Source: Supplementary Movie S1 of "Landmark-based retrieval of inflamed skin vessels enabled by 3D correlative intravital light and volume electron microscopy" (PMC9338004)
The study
The authors film blood vessels in the inflamed skin of living, anaesthetised mice through a dorsal skinfold chamber, then fix the skin and work out how to find the same vessel again in the electron microscope.

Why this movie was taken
It is the live-imaging step, an example of a vessel segment recorded during skin inflammation. Inflammation was induced by a reverse passive Arthus reaction (BSA intravenously, anti-BSA antibody into the skin). The mice are LysM-GFP, with GFP in myelomonocytic cells. Red: PECAM-1 (CD31) antibody, endothelial cells. Green: neutrophils. White: platelets, labelled by GPIbβ antibody. Single panel, confocal (Zeiss LSM 880 Airyscan), apparently a 3D rendering of the vessel. The printed clock (h:min:s) runs from 0 to about 60 min. The caption gives 6 fps, which may be playback speed; with about 134 distinct frames, the real interval would be roughly 27 s. Scale bar 10 µm.

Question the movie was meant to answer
How do neutrophils and platelets behave in and around the wall of a skin vessel during inflammation?

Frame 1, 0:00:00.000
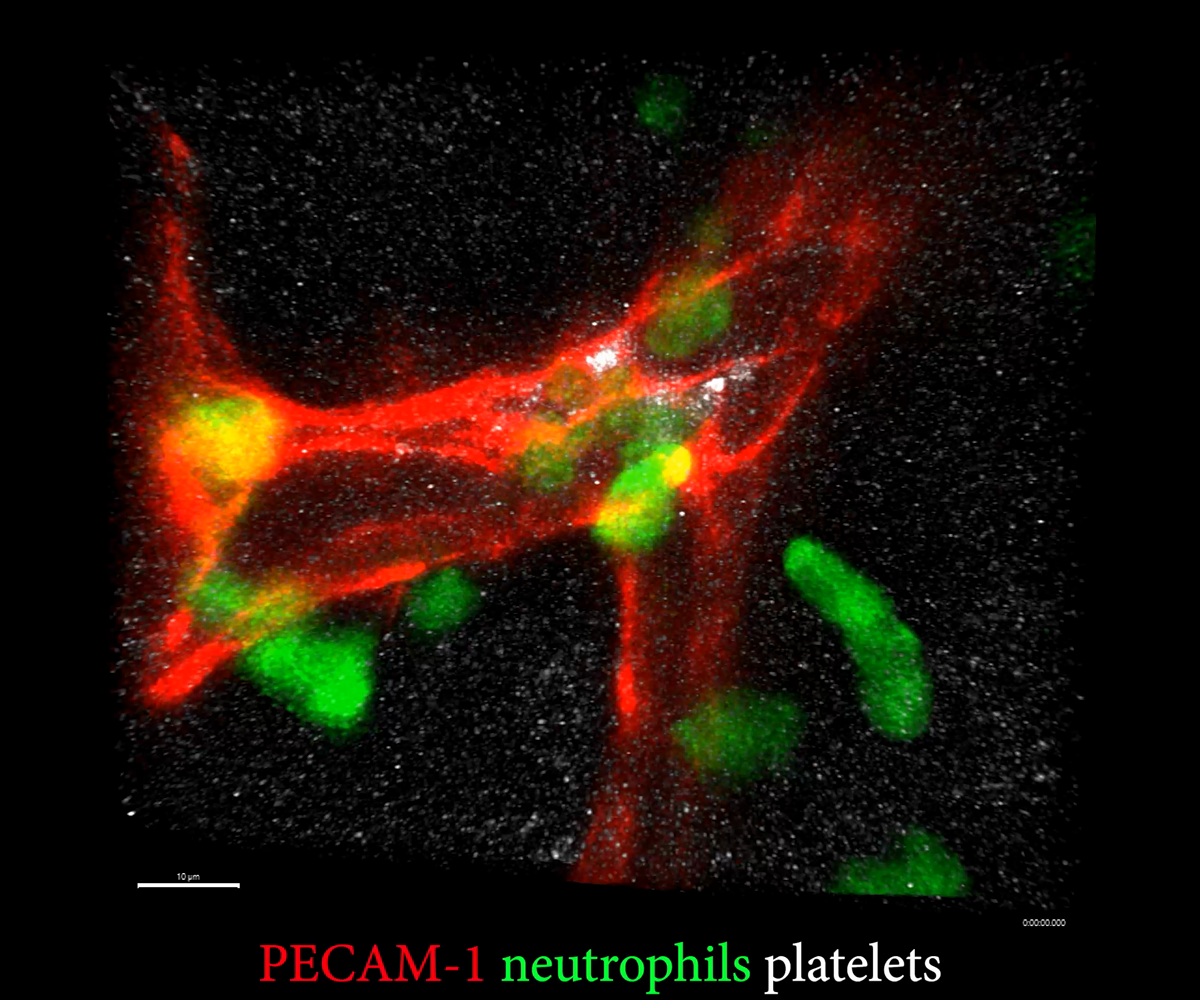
The inflamed skin vessel is already recruiting leukocytes. Its endothelial cells form a branching tube about 15 µm across at the main segment, probably a postcapillary venule, with PECAM-1 brightest along edges and lines that are likely cell borders. Normally these junctions retain blood cells and most plasma protein. In the Arthus reaction, antibody and BSA form immune complexes at the wall. From other work, these engage Fc receptors and complement, the endothelium displays selectins and ICAM-1, and neutrophils arrest, crawl and cross the wall. Platelets, which carry GPIbβ, can adhere where the wall is damaged or being crossed, limiting bleeding.

Here, rounded GFP-positive cells cluster at the branch point and at the junction at the other end of the segment, overlapping the PECAM-1 signal. Others lie clear of the wall, including one stretched to about 20 µm, a shape typical of a neutrophil migrating through tissue, so some have probably already left the blood. LysM-GFP also marks monocytes and macrophages, so not every cell need be a neutrophil. Platelets form a few small patches at the branch point, beside the neutrophils, without any visible occluding thrombus. In this projection, overlap cannot tell luminal cells from those on or in the wall; movement over the next hour should help.

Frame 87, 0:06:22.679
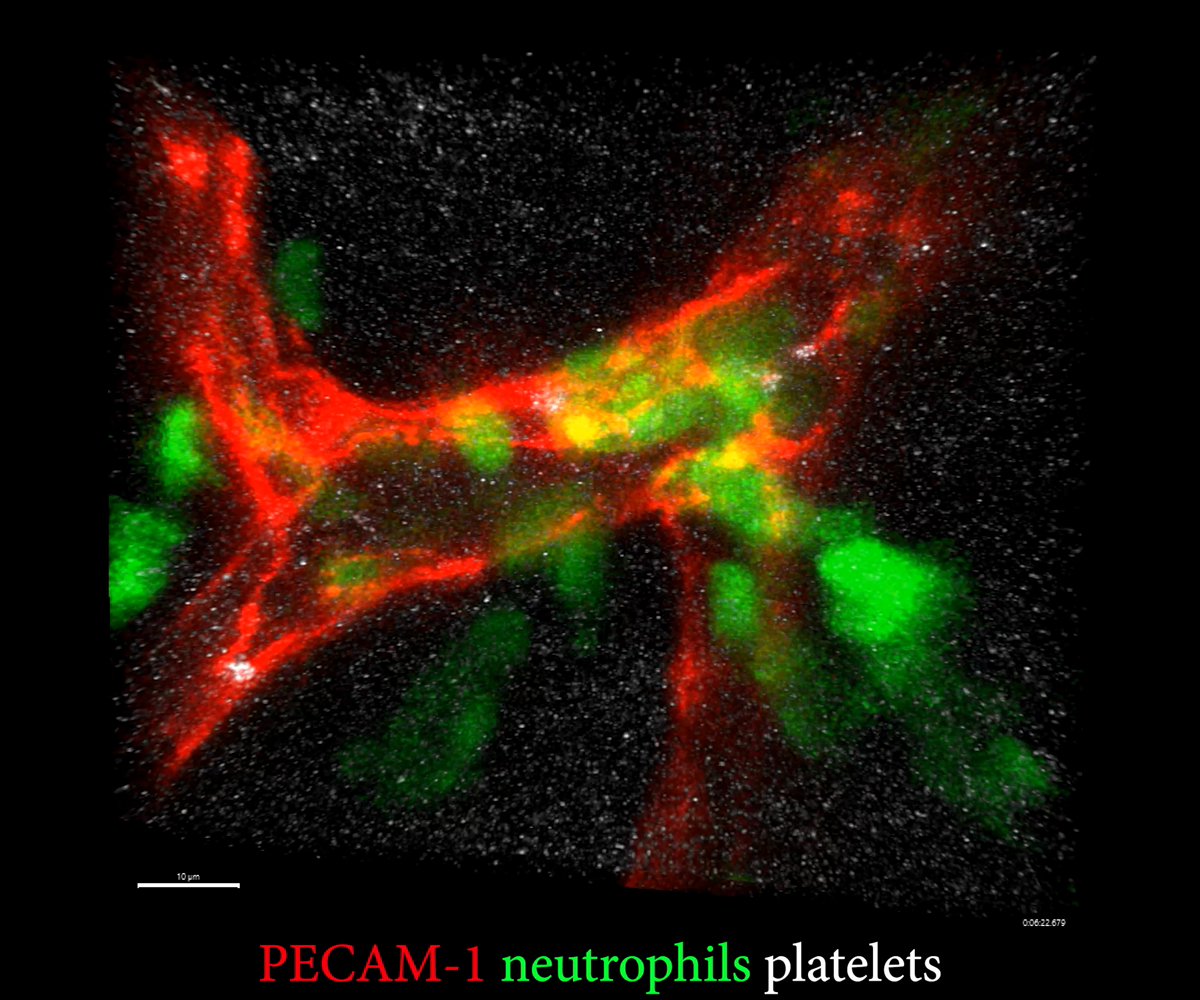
Leukocytes are moving through the wall at the branch point while others gather there, making it a likely exit hotspot. GFP-positive cells overlapping PECAM-1 beside the side branch put out extensions beyond the wall by 2-3 min, and several lie outside by 4 min. This sequence fits transendothelial migration, probably through loosened junctions, though the projection cannot show each crossing. At 6:22 the whole vessel jumps about 4 µm sideways and PECAM-1 dims in a single step, so the imaged volume was probably repositioned. The fuller main segment and the larger bright cells outside in this frame may therefore be newly visible rather than newly recruited.

At the opposite junction, a rounded cell overlapping the wall shrinks over the first 3 min while a large GFP-positive body builds up outside, which looks like exit. But an extravascular cell also creeps over the vessel to that side, so crawling along its outer surface may have supplied part of it. The elongated tissue cell advanced roughly 15 µm in the first minute, trailing a thin tail, as expected of a fast neutrophil. Platelet patches persist or reappear at the wall without building an occlusive thrombus, consistent with local adhesion; a sealing role remains unproven.

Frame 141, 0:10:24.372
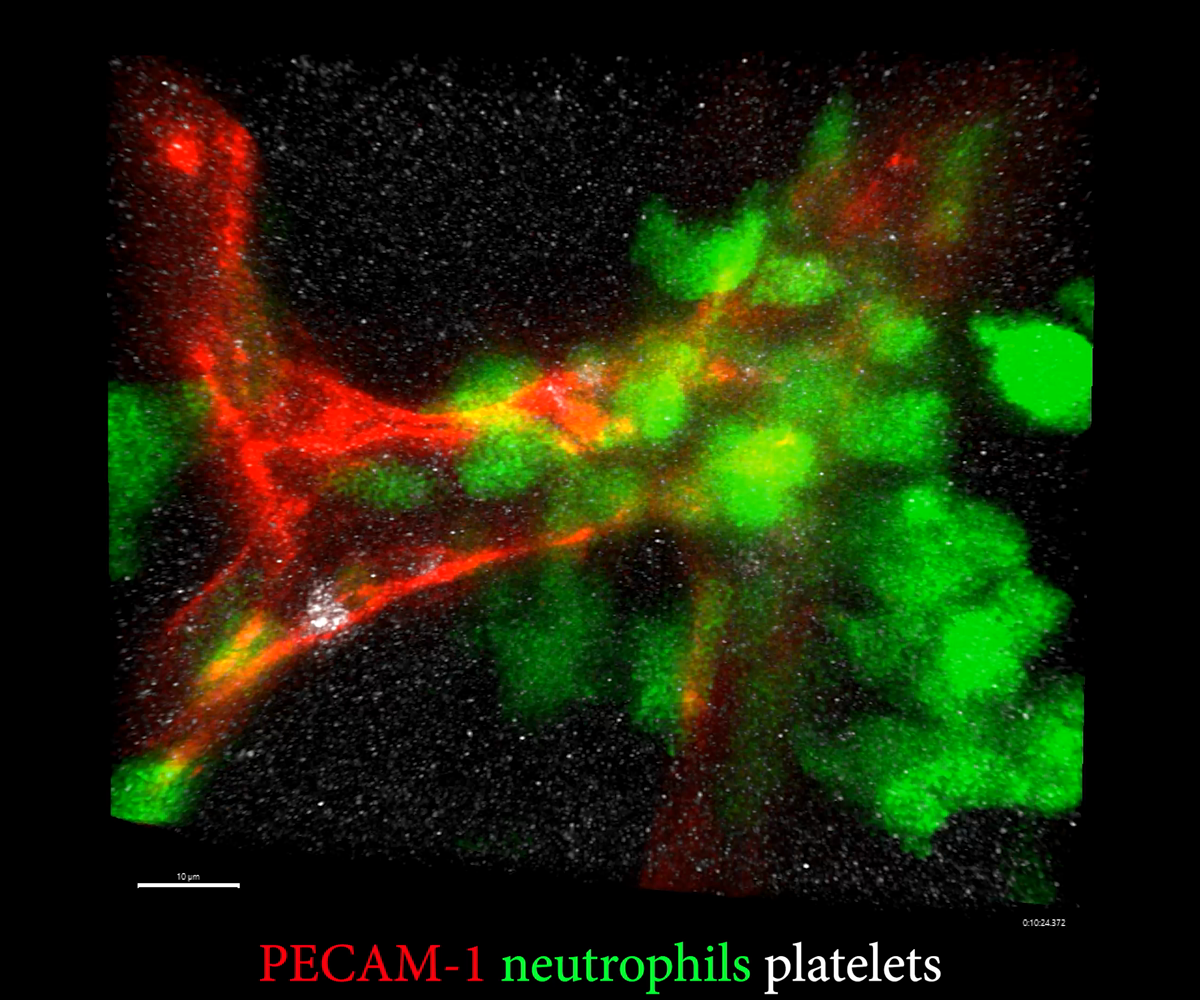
Leukocytes are now massing in the tissue beside the branch point, and exit from this vessel is not their only source. GFP-positive cells enter from beyond the imaged volume by 7-8 min, near the side branch, from the far tissue and around the upper vessel arm. By about 9 min some have joined the bright cells already outside the wall, forming a lobed cluster. My earlier note gave too much weight to local exit. This convergence resembles early neutrophil swarming, in which, from other work, clustered cells release LTB4 and chemokines that draw in more; here that relay is a guess, and a shared immune-complex or complement gradient could do the same.

Inside the branch, GFP-positive cells remain crowded, so recruitment from blood probably continues. PECAM-1 lines there become blurred by 10:24, but a depth shift or overlying cells could explain this, so it does not establish junction opening. Platelet patches spread, disperse and reappear elsewhere on the wall, suggesting reversible adhesion rather than a growing thrombus.

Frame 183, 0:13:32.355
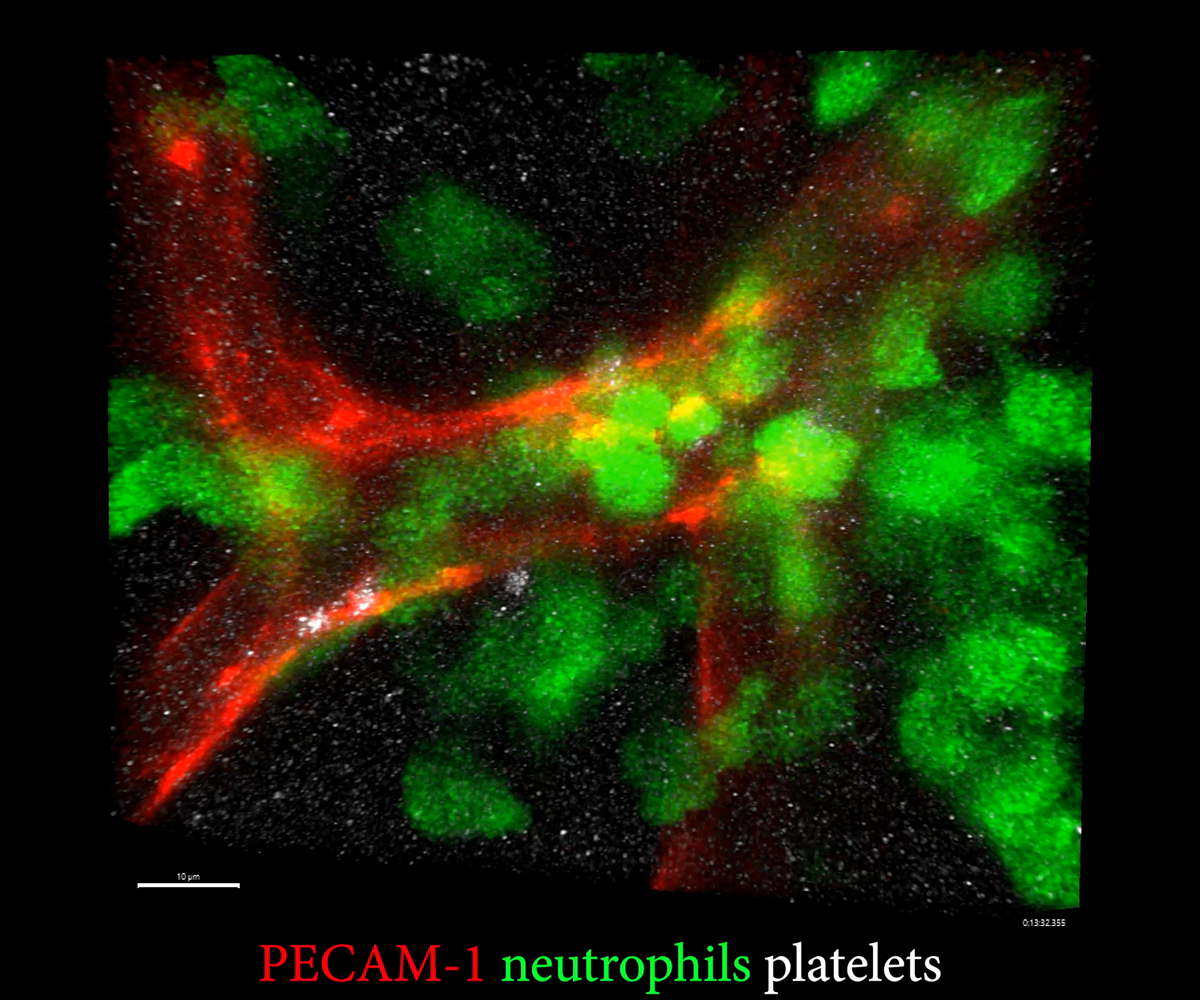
Leukocytes in the tissue are now redistributing as much as gathering. One GFP-positive cell pulls off the outer surface of the upper vessel arm by about 11 min, its thin tail still touching the wall. It then crosses about 40 µm of tissue to the neighbouring vessel arm by 13:05, near 15 µm/min. That speed and polarity fit a neutrophil, with actin pushing the front and myosin probably retracting the rear. The lobed cluster beside the branch point holds until about 12 min, then loosens into separate cells, while another bright cell leaves the imaged volume. This weakens my swarming interpretation: a stable swarm should retain its cells, so competing local cues seem more likely.

GFP-positive cells still crowd the branch, so recruitment probably continues, and one stretches along the side branch without a resolvable crossing. A tissue cell also spreads over the opposite junction. Platelet patches change position repeatedly, either moving along the wall or detaching and being replaced, still without an occlusive thrombus.

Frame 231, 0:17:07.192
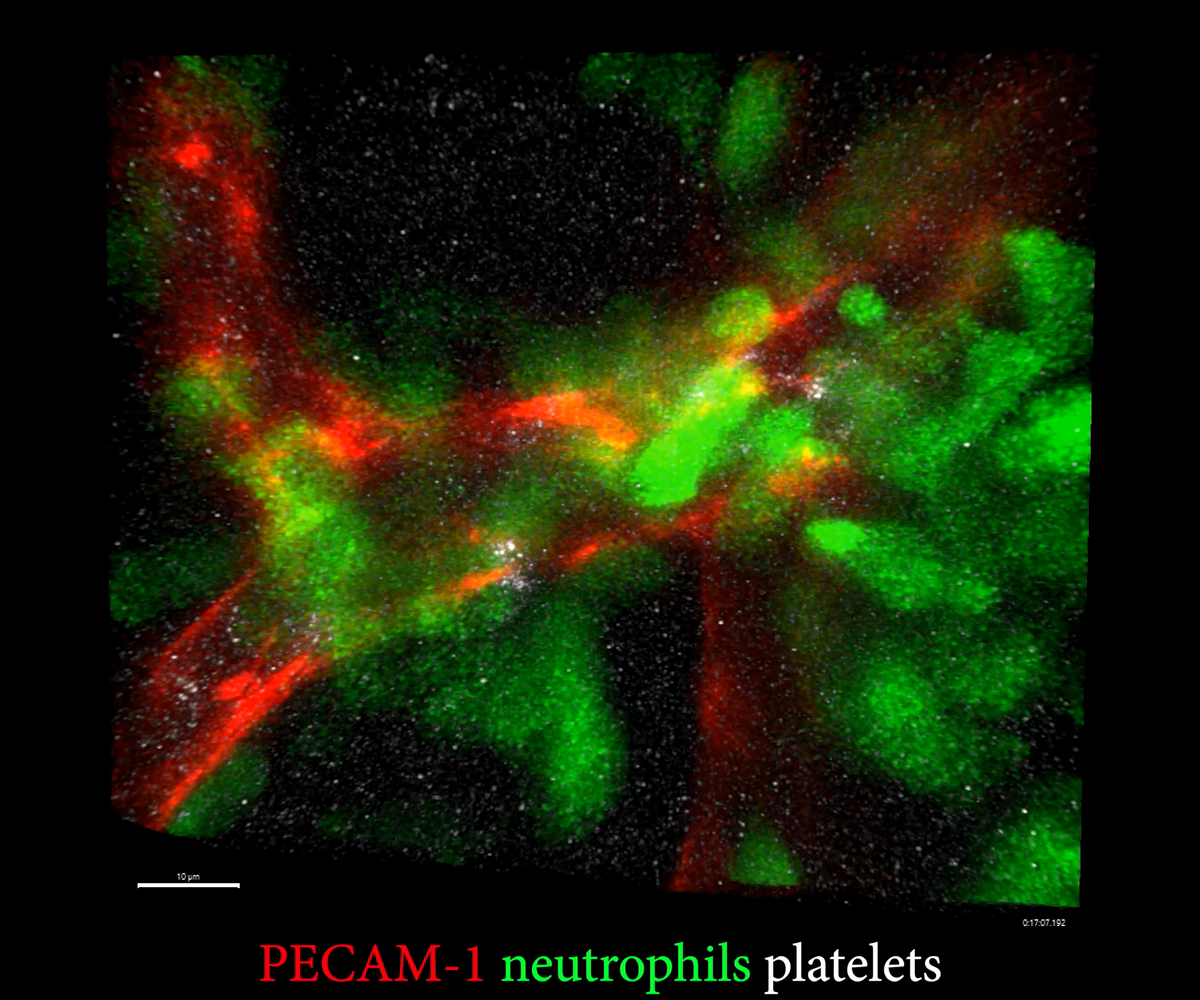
Leukocytes are now probably leaving the branch point through the wall, in the clearest exit sequence so far. Beside the side branch, a GFP-positive cell bulges past the PECAM-1 line by about 15:20 and rounds up outside. A dimmer body then spreads from it into the tissue, and by 17:07 only a small bright knob remains at its vessel-side end. This fits a neutrophil extending its front and pulling its rear after it, although an overlapping second cell could look similar.

At the opposite wall, rounded lobes protrude around 15:50, joined to the vessel by narrow pieces, while PECAM-1 there looks broken. It looks more continuous by 17:07, which would fit junction resealing, but the lobes that hid it have moved away, so simple uncovering is as likely.

Platelets overlie one leukocyte in the branch, possibly bound through P-selectin–PSGL-1. Another patch stays on the main segment's wall throughout, so my account of constant repositioning was too broad.

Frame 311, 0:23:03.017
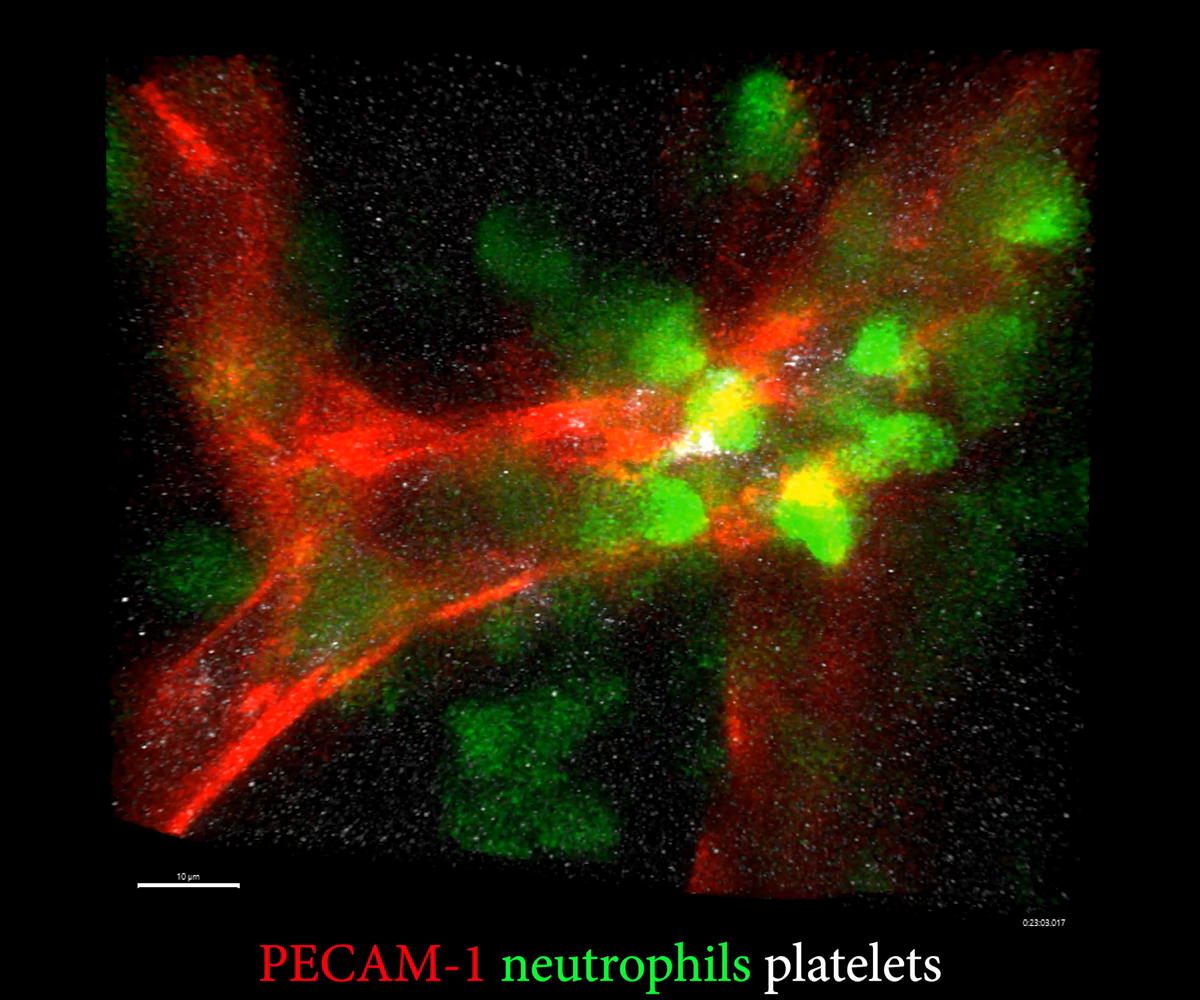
Leukocytes are now leaving the tissue beside the branch point faster than they are replaced, while the vessel keeps its own supply. GFP-positive cells cover over 40% of that tissue at 17:07 but only about 7% at 23:03. A depth shift may exaggerate the last step, because PECAM-1 brightens from about 21:30, but the gradual loss suggests migration out of the imaged volume and further weakens the swarming idea.

Inside the branch, cells remain packed. From about 21 min one sits at the wall beside the side branch, and by 22:02 its PECAM-1-overlapping end stays at the wall while its body projects beyond. It still spans the wall at 23:03, which fits transmigration in progress, though overlap in projection could mimic it. At the opposite junction, a rounded cell lingers for about 3 min, breaks into smaller lobes by 21:35 and is gone by 22:02, by exit, detachment or a depth change.

Platelets overlie a leukocyte in the branch until about 20 min, and a denser patch later forms beside another. The long-lived patch on the main segment's wall swells four- to fivefold at 19:48-20:15, just after GPIbβ signal spreads over the adjoining lumen, then shrinks back to a small core in the same place. Loosely held platelets thus seem to join and leave a core firmly held by endothelium or exposed matrix.

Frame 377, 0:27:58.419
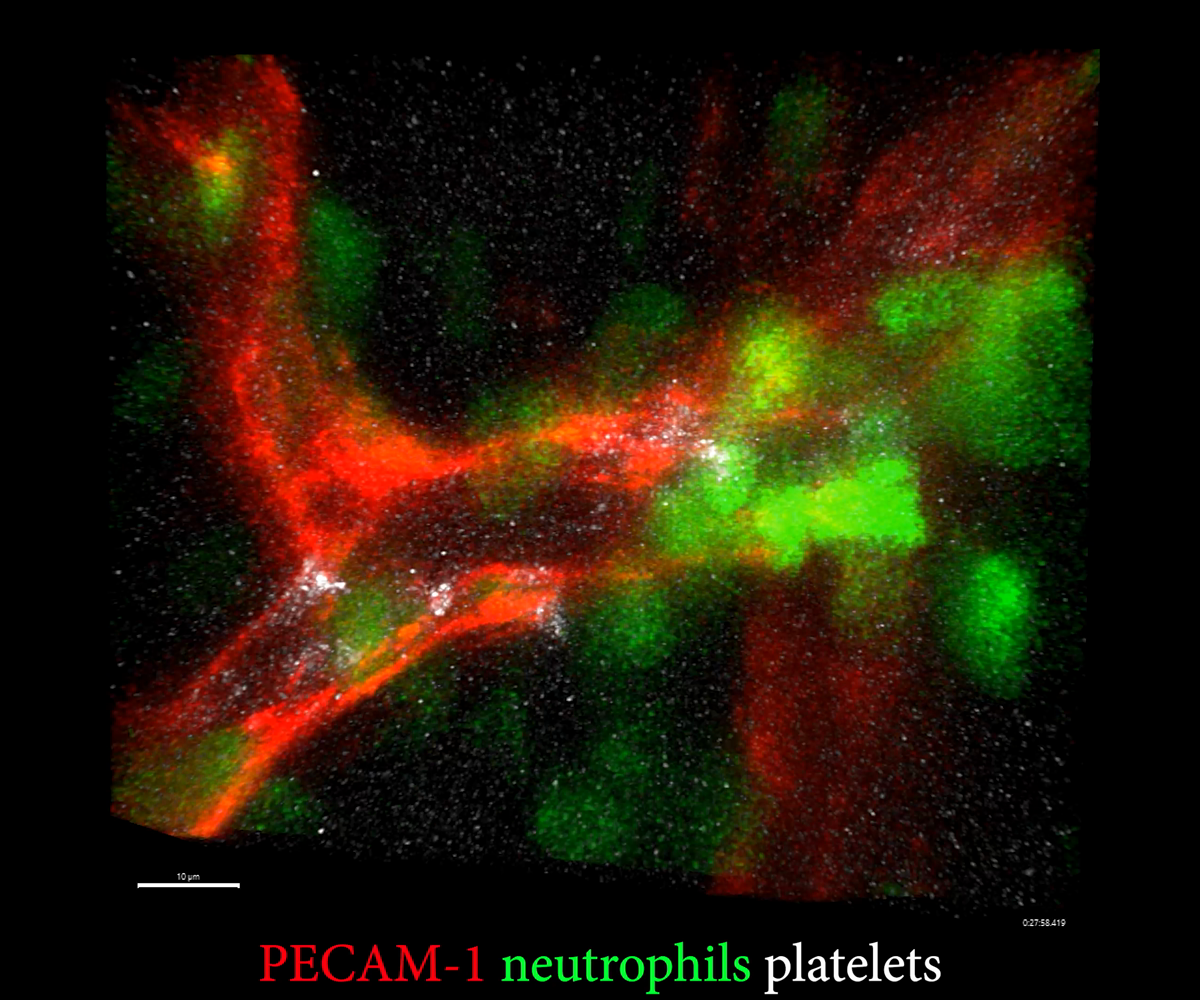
The leukocyte that seemed to be leaving beside the side branch stays at the wall instead. Its outer end still projects at 23:50, but by about 24:43 the cell lies along the PECAM-1 line, then broadens over the branch mouth. My reading of transmigration in progress now looks too firm: it may have probed and retracted, reversed, or only overlapped the wall in projection. On the branch's other wall, a GFP-positive cell tapers to a PECAM-1-positive contact and about a minute later a rounded one lies clear of it, which fits exit or detachment; by 26:24 a similar cell is back over the wall.

GFP-positive cells pack the branch and gather beyond its far wall by 27:58, covering about a quarter of that tissue, so it has regained part of what it lost.

Platelets persist beside branch leukocytes. The old patch on the main segment's wall almost vanishes around 26:04-26:31, then returns at the same spot. Larger new patches build on that wall by 27:24 and at the inner corner of the opposite junction by 27:58, some near a GFP-positive cell. Local activation or wall damage probably promotes this adhesion, still without visible occlusion.

